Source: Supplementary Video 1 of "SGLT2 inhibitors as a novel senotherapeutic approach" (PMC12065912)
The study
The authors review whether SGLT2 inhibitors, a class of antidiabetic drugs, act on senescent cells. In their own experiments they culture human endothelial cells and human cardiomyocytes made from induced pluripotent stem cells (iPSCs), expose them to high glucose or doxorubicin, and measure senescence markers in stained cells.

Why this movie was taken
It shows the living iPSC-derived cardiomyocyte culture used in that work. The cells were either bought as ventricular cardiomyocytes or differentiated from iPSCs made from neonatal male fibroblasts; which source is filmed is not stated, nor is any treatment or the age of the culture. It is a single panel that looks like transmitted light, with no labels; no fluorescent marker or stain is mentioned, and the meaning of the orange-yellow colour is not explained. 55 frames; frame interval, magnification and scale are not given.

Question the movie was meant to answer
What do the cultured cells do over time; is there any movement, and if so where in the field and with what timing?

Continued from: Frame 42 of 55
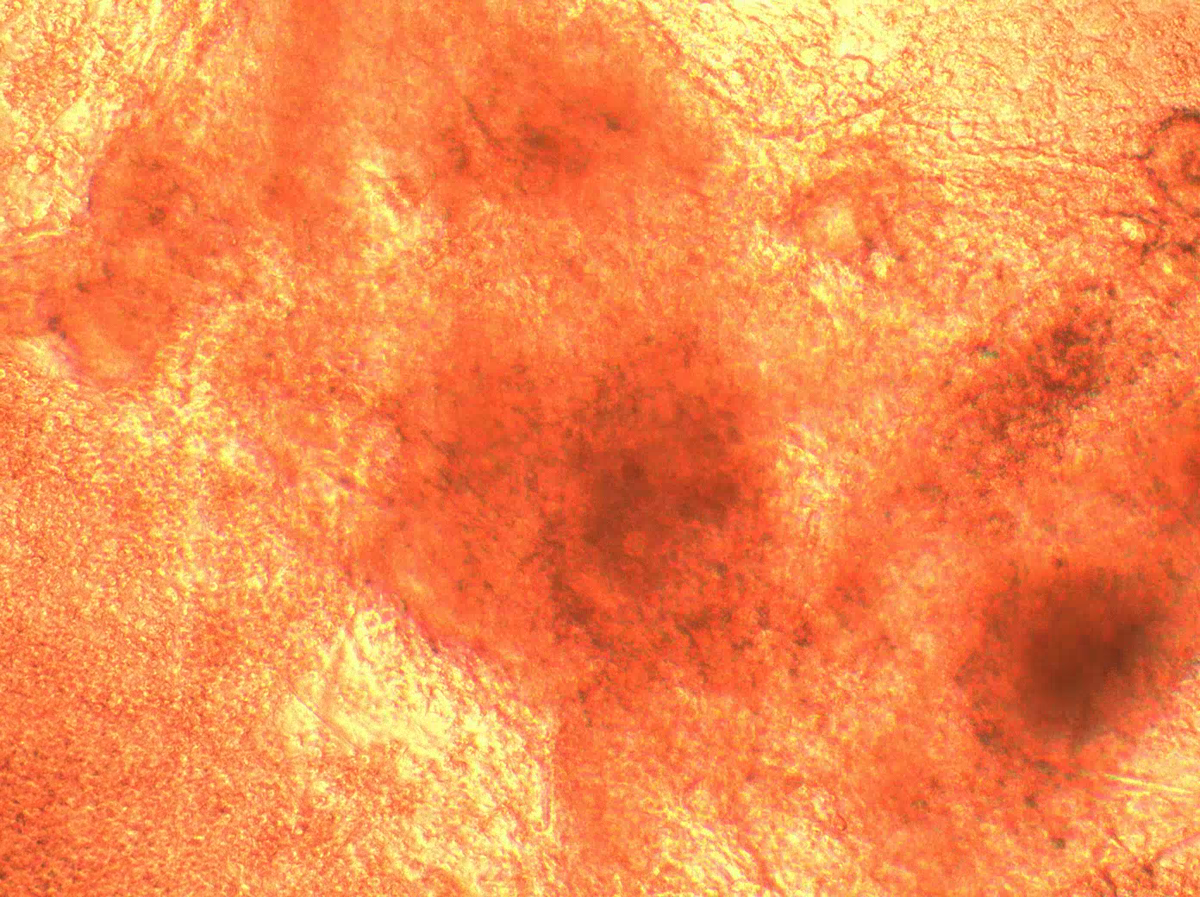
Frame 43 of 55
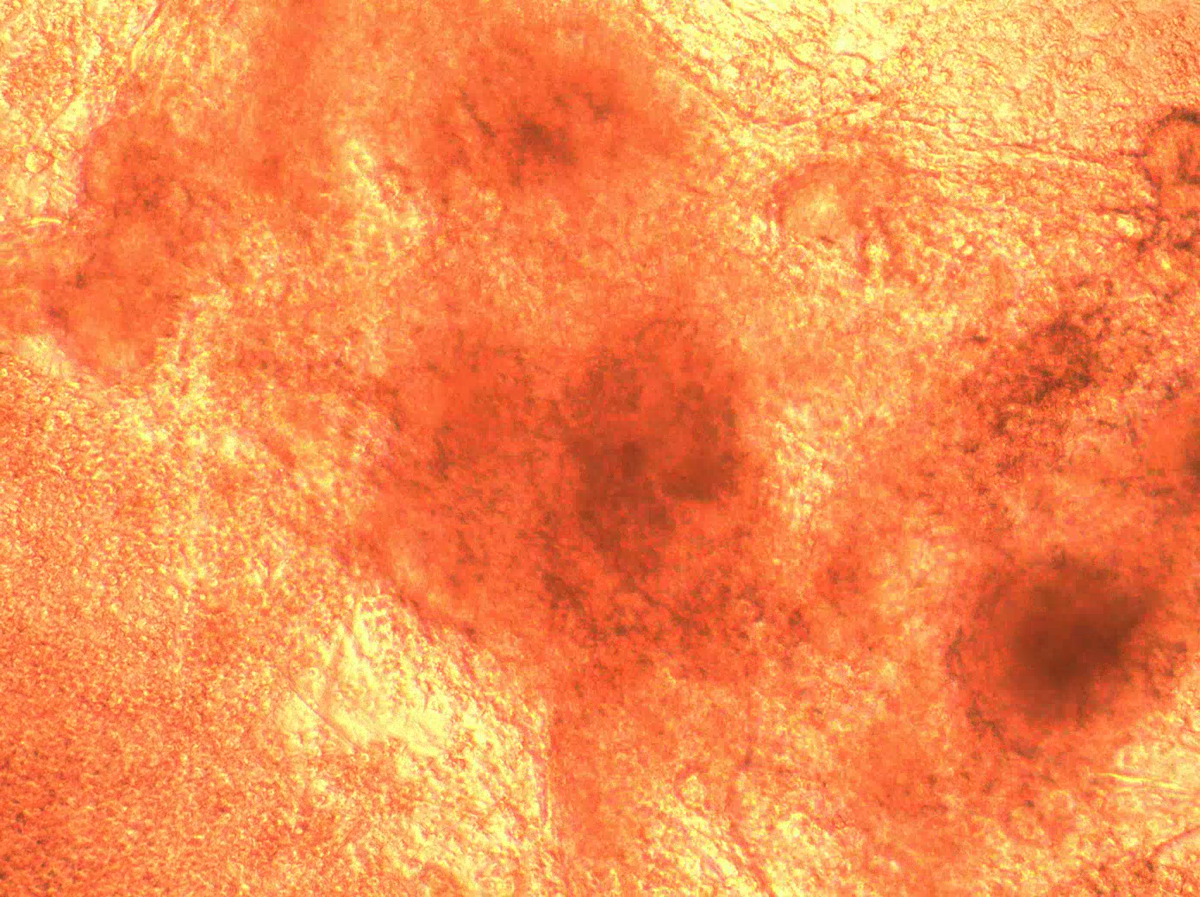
The cardiomyocytes carry the fourth contraction to its largest visible shortening so far in this beat, and the edge mound now joins in. Its dark core moves toward the central mound and upward, and its outline becomes rounder, as in the third beat. The central mound's core and left flank rise strongly too. Meanwhile the upper mound's core and the bright patch beside it move back, away from the edge mound, reversing their shift of one step earlier and passing their resting places, while the distant thin sheet again stays nearly still.

The upper tissue has reversed at this stage of every beat so far, so the two-stage pull is a repeatable property of the culture. Because it goes beyond rest, relaxation of the upper tissue alone cannot explain the reversal; the upper tissue or neighbours beyond it probably pull actively, with the edge mound's late inward movement as the other half of the exchange. Conduction delay and uneven stiffness both remain possible.

If this is the peak, which relaxation must confirm, peaks fall near frames 10, 21, 32 and 43. That even eleven-step spacing matches the onsets, and supports a steady pacemaker or unmentioned electrical pacing.

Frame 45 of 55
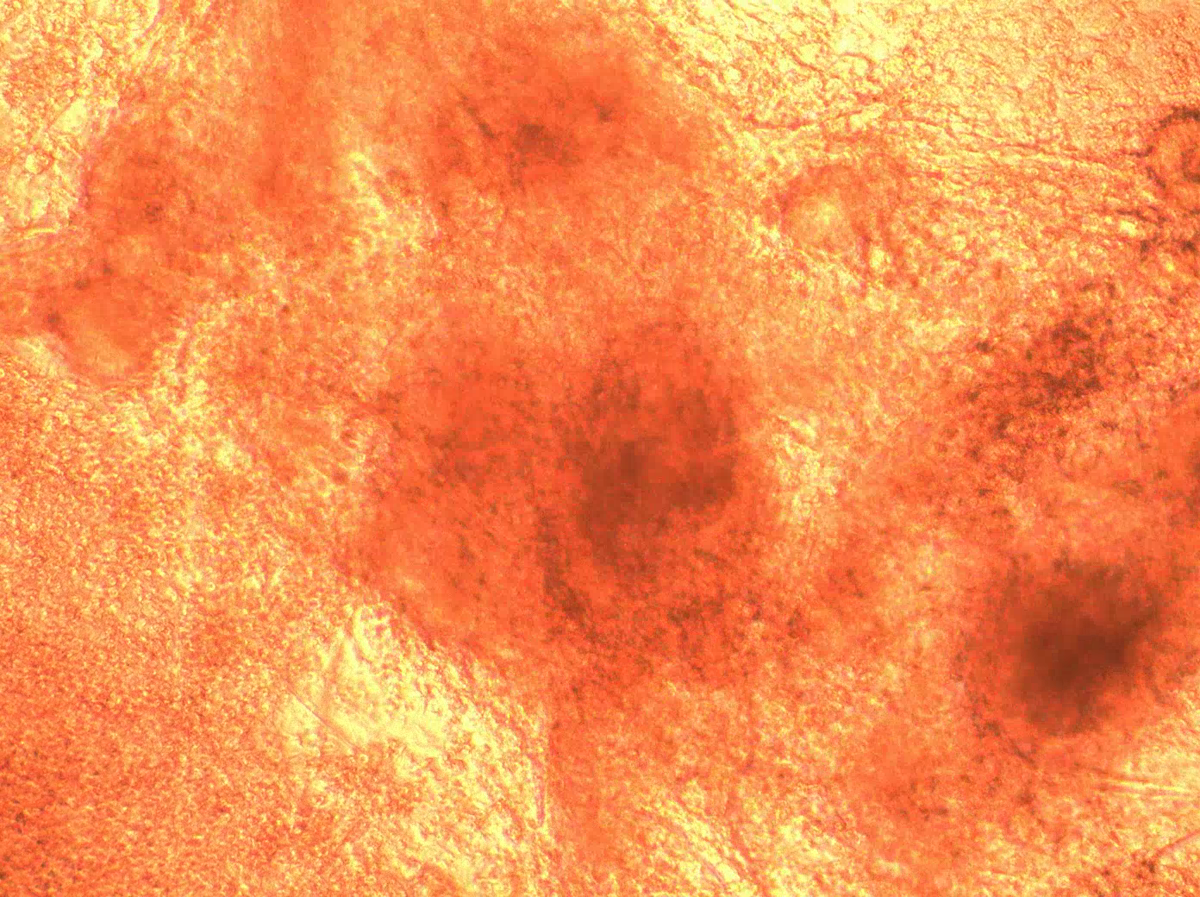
The cardiomyocytes relax from the fourth beat, which confirms that its visible peak fell near frame 43. The edge mound's core moves outward and down, its rounded outline becomes more ragged, and the dark tissue drawn in beyond it withdraws over both steps. The marginal ring eases outward, the central mound's core and left flank settle downward over a distance at least as great as the edge mound's, and the bright patch returns toward its resting place. The upper mound's core hardly changes at first, then eases back. The distant thin sheet stays nearly still, so this is recoil within the thick tissue, not drift.

Calcium is probably being returned to the sarcoplasmic reticulum and pumped out of the cells, so cross-bridges detach and stretched matrix pulls the mounds back. The streak below the central mound sharpens as in earlier recoveries, perhaps through slowing or refocusing. The tissue is close to rest but not quite there.

Peaks near frames 10, 21, 32 and 43 make three equal intervals within sampling error, which fits a steady pacemaker but cannot exclude unmentioned pacing. At this rhythm, the next onset would fall near frame 53 and the next peak near frame 54.

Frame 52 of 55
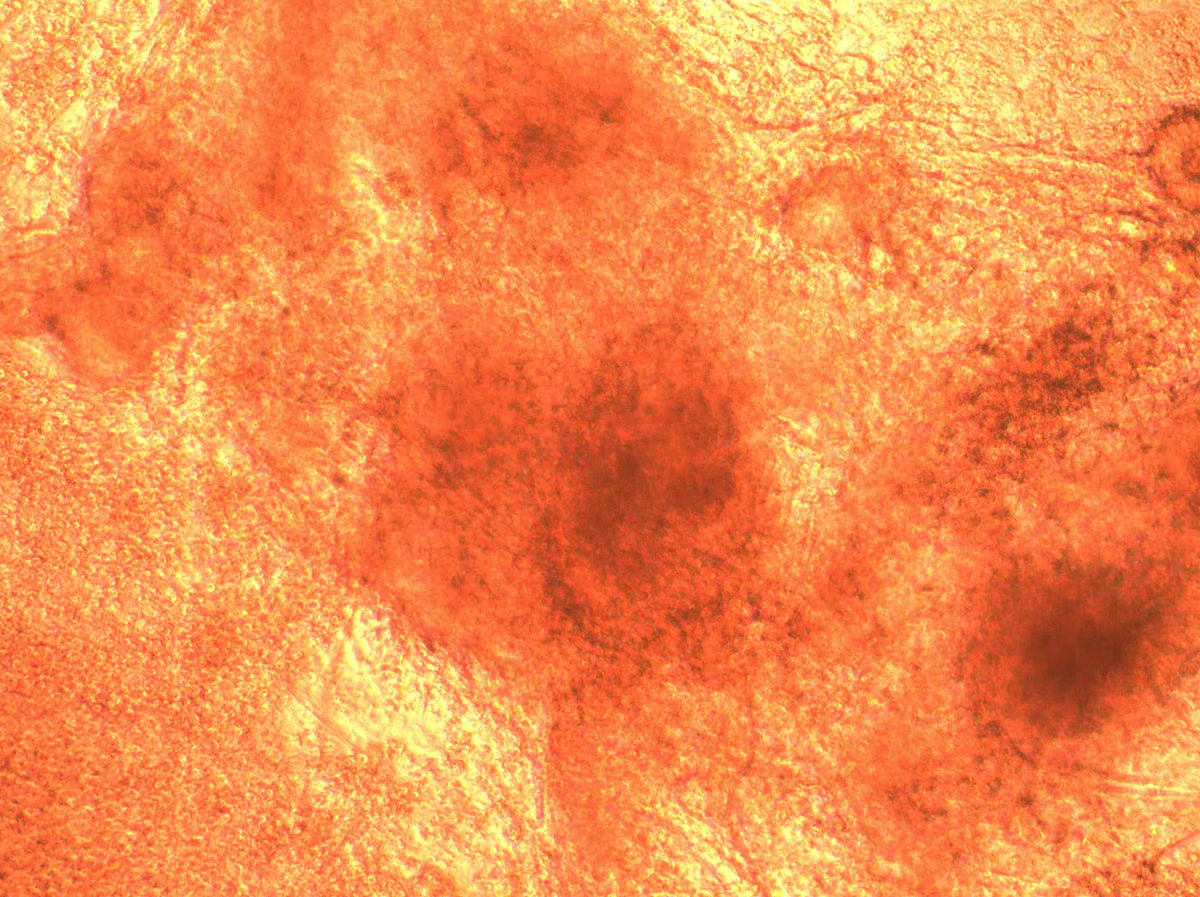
The cardiomyocytes finish relaxing from the fourth beat and then stay at rest, with no fifth contraction by the end of this interval. The central mound's core and lower streak, its border with the thin sheet, the upper mound's core and the marginal ring all hold their places, and any remaining recoil of the edge mound is too slight to separate from flicker. The central mound's grain becomes crisper, but nothing converges, so this is probably compression or thick tissue settling into focus.

The tissue has again returned to nearly the same resting layout, so the shortening remains reversible after four beats. Calcium is probably low and few cross-bridges attached, while pacemaker-like currents may be bringing some cells toward threshold. The absence of any extra twitch argues against an independently beating patch large enough to see, though weak or deep ones could be missed. The silence so far also fits the expected peak near frame 54, which remains untested.

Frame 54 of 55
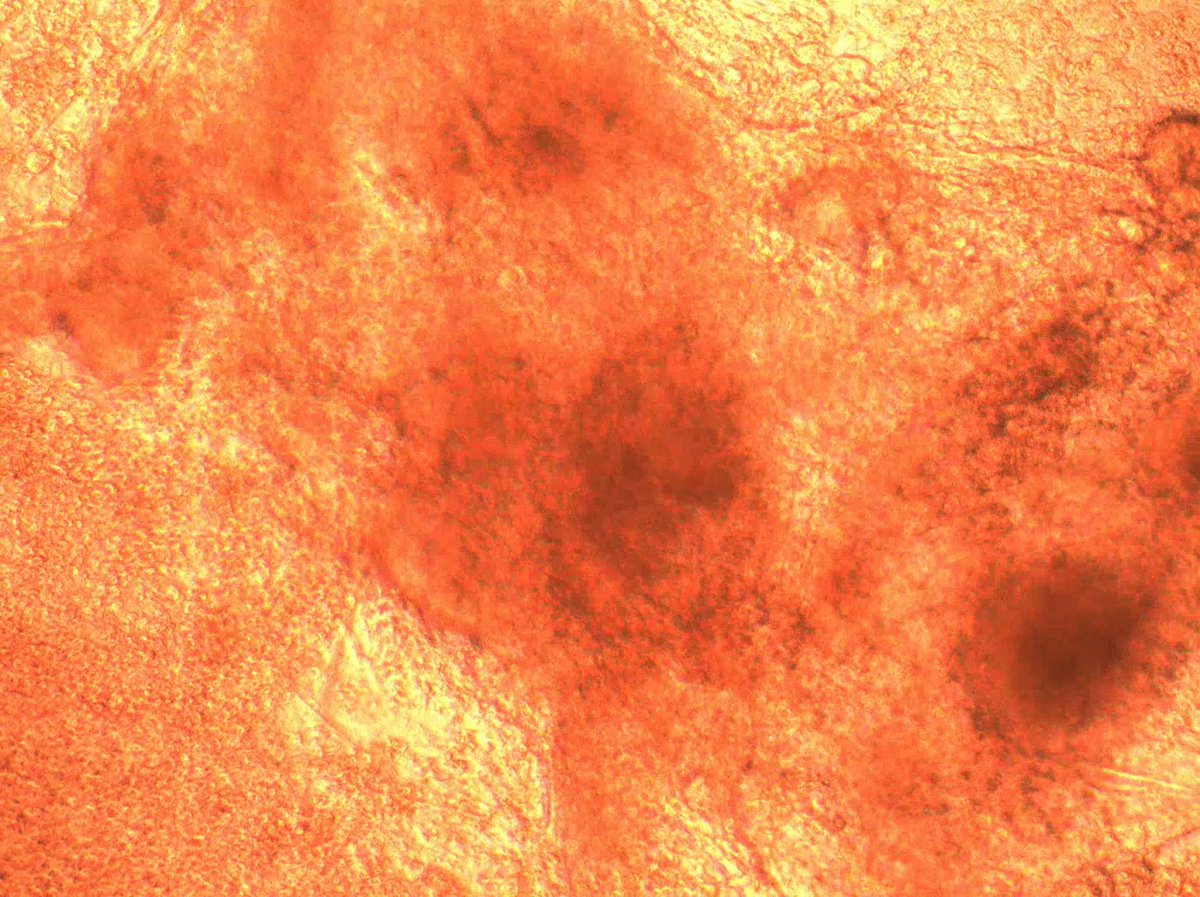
The cardiomyocytes contract a fifth time, when the earlier rhythm predicted, and both phases of the beat fall within this interval. At frame 53 the upper mound's core and the bright patch have already shifted toward the edge mound, the strand below the edge mound has risen toward it, and tissue beyond it has started inward. One step later the edge mound's core has moved toward the central mound and its outline has rounded, the granular cluster and marginal ring have come inward, and dark tissue beyond the edge mound has been drawn into view. The central mound's core and left flank rise. The bright patch turns back, while the upper mound's core still lies on the edge mound's side of rest. The distant thin sheet stays nearly still.

Onsets now fall at frames 9, 20, 31, 42 and 53, four equal intervals of eleven steps. The early pull toward the edge mound has opened all five beats, with the edge mound's own inward movement one step later. That order could reflect activation spreading from the edge mound's side or a constant imbalance of strength and anchorage.

Calcium-driven shortening, probably started by a steady pacemaker region or unmentioned pacing, is under way. Relaxation has not been seen, so a peak at frame 54 remains unconfirmed.

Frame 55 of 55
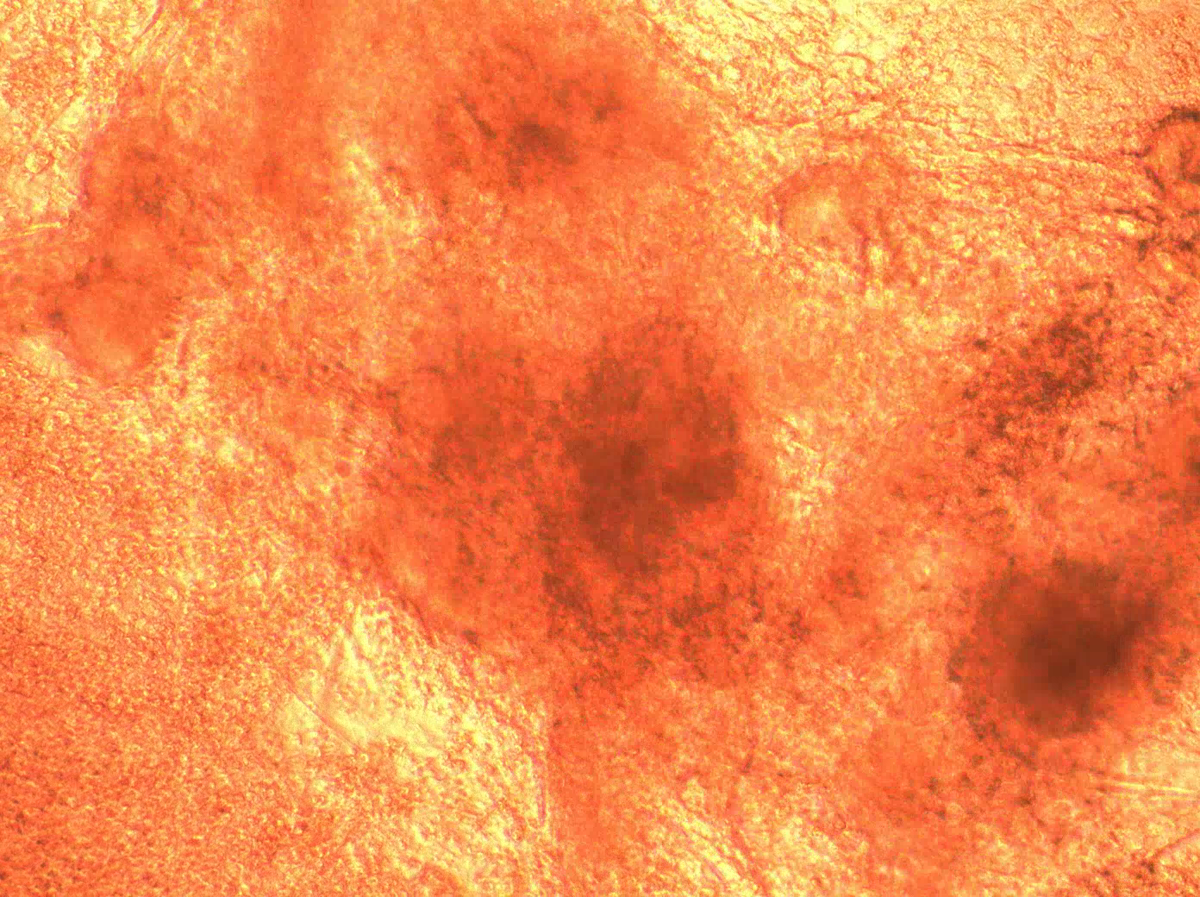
The cardiomyocytes begin relaxing from the fifth beat on the edge mound's side as the movie ends, so its visible peak fell near frame 54, as predicted. The edge mound's core moves down and the marginal ring outward, and dark tissue drawn in beyond the edge mound partly withdraws. The upper mound's core and the bright patch move the opposite way, away from the edge mound and past their resting places, and the central mound's core and left flank stay raised. The upper and central tissue has therefore not yet begun to recover, while the edge side lets go. The same lag followed the first peak, which was probably also sampled early in the contraction.

Probably calcium is falling and cross-bridges are detaching first near the edge mound; later activation, slower clearance or different load could hold the rest. Full recovery falls outside the movie. Onsets at frames 9, 20, 31, 42 and 53 and peaks near 10, 21, 32, 43 and 54 give four equal intervals: regular, connected beating in the thick tissue, with the distant thin sheet nearly still. Spontaneous pacemaking is the likely driver, but pacing is not excluded. Without a frame interval the rate is unknown, and the movement says nothing about senescence or treatment.

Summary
The iPSC-derived cardiomyocytes form a connected tissue of thick mounds, bridges and thinner sheets that shortens and recovers five times. Visible onsets fall at frames 9, 20, 31, 42 and 53, and peaks near frames 10, 21, 32, 43 and 54, eleven steps apart each time. Each beat has two stages. First the upper mound and bridges are drawn toward the edge mound. One step later the edge mound moves toward the central mound, the central mound rises, and the upper tissue reverses, its bright patch passing its resting place by the peak or the step after. The tissue is back within a small fraction of its excursion about two to three steps after the peak, rests for more than half of each cycle, and returns to nearly the same layout (frames 1, 13, 30), so shortening is largely reversible. The fifth recovery is incomplete at frame 55.

From other work, the cycle is probably this: pacemaker-like currents bring some cells to threshold, gap junctions spread the action potential, calcium entry and release drive cross-bridge cycling, and calcium removal allows relaxation while stretched matrix recoils. The movie shows only the mechanical result; voltage, calcium and coupling are inferred.

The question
The movie answers this partly. It clearly shows that the culture moves, by repeated contraction and relaxation rather than drift, because landmarks converge and then return to their own starting points (frames 8–13, 19–23, 30–34, 41–46, 52–55). Movement is strongest beyond the edge mound, in the central mound's left flank and beside the upper mound, at up to about one per cent of the field's width; the thin sheet farthest from the mounds moves by about a tenth of that. Timing is regular to within one frame, with rest between beats (frames 13–19, 24–30, 35–41, 46–52).

The beating rate, the pacemaker site, and whether beating is spontaneous or paced remain unknown. Moving regions may contract or be dragged. The movie says nothing about senescence, treatment or SGLT2 inhibitors.

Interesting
First, every beat opens with a pull toward the edge mound and its underside, followed by a reversal of the upper tissue (frames 9–10, 20–21, 31–32, 42–43, 53–55). Activation could spread from the edge mound's side, or the two sides could differ in strength and anchorage. The order is fairly certain, its cause is not: in spontaneously beating iPSC-cardiomyocyte sheets elsewhere, contraction began at several sites and did not always follow the order of excitation [PMC7511828]. Fast voltage or calcium imaging, repeated with a myosin inhibitor, would separate them.

Second, the distant thin sheet hardly moves. It may contain non-myocytes, be electrically uncoupled, or contract against firm attachment. The stillness is fairly certain, the cause unknown. Calcium imaging with troponin T, connexin 43 and fibroblast-marker staining would help.

Third, the upper tissue lets go late. In the first frame after the peak, the edge mound and its surroundings have begun to relax, while the upper mound's core is beyond rest on the side away from the edge mound (frames 11, 22, 33, 44, 55). Elastic recoil alone would not normally carry it there, so late active tension in the upper tissue or outside the view is likely. Confidence is moderate, as sampling is coarse. High-speed motion tracking over a wider field, with calcium imaging and local stiffness measurements, could distinguish later activation, slower calcium clearance and different load.

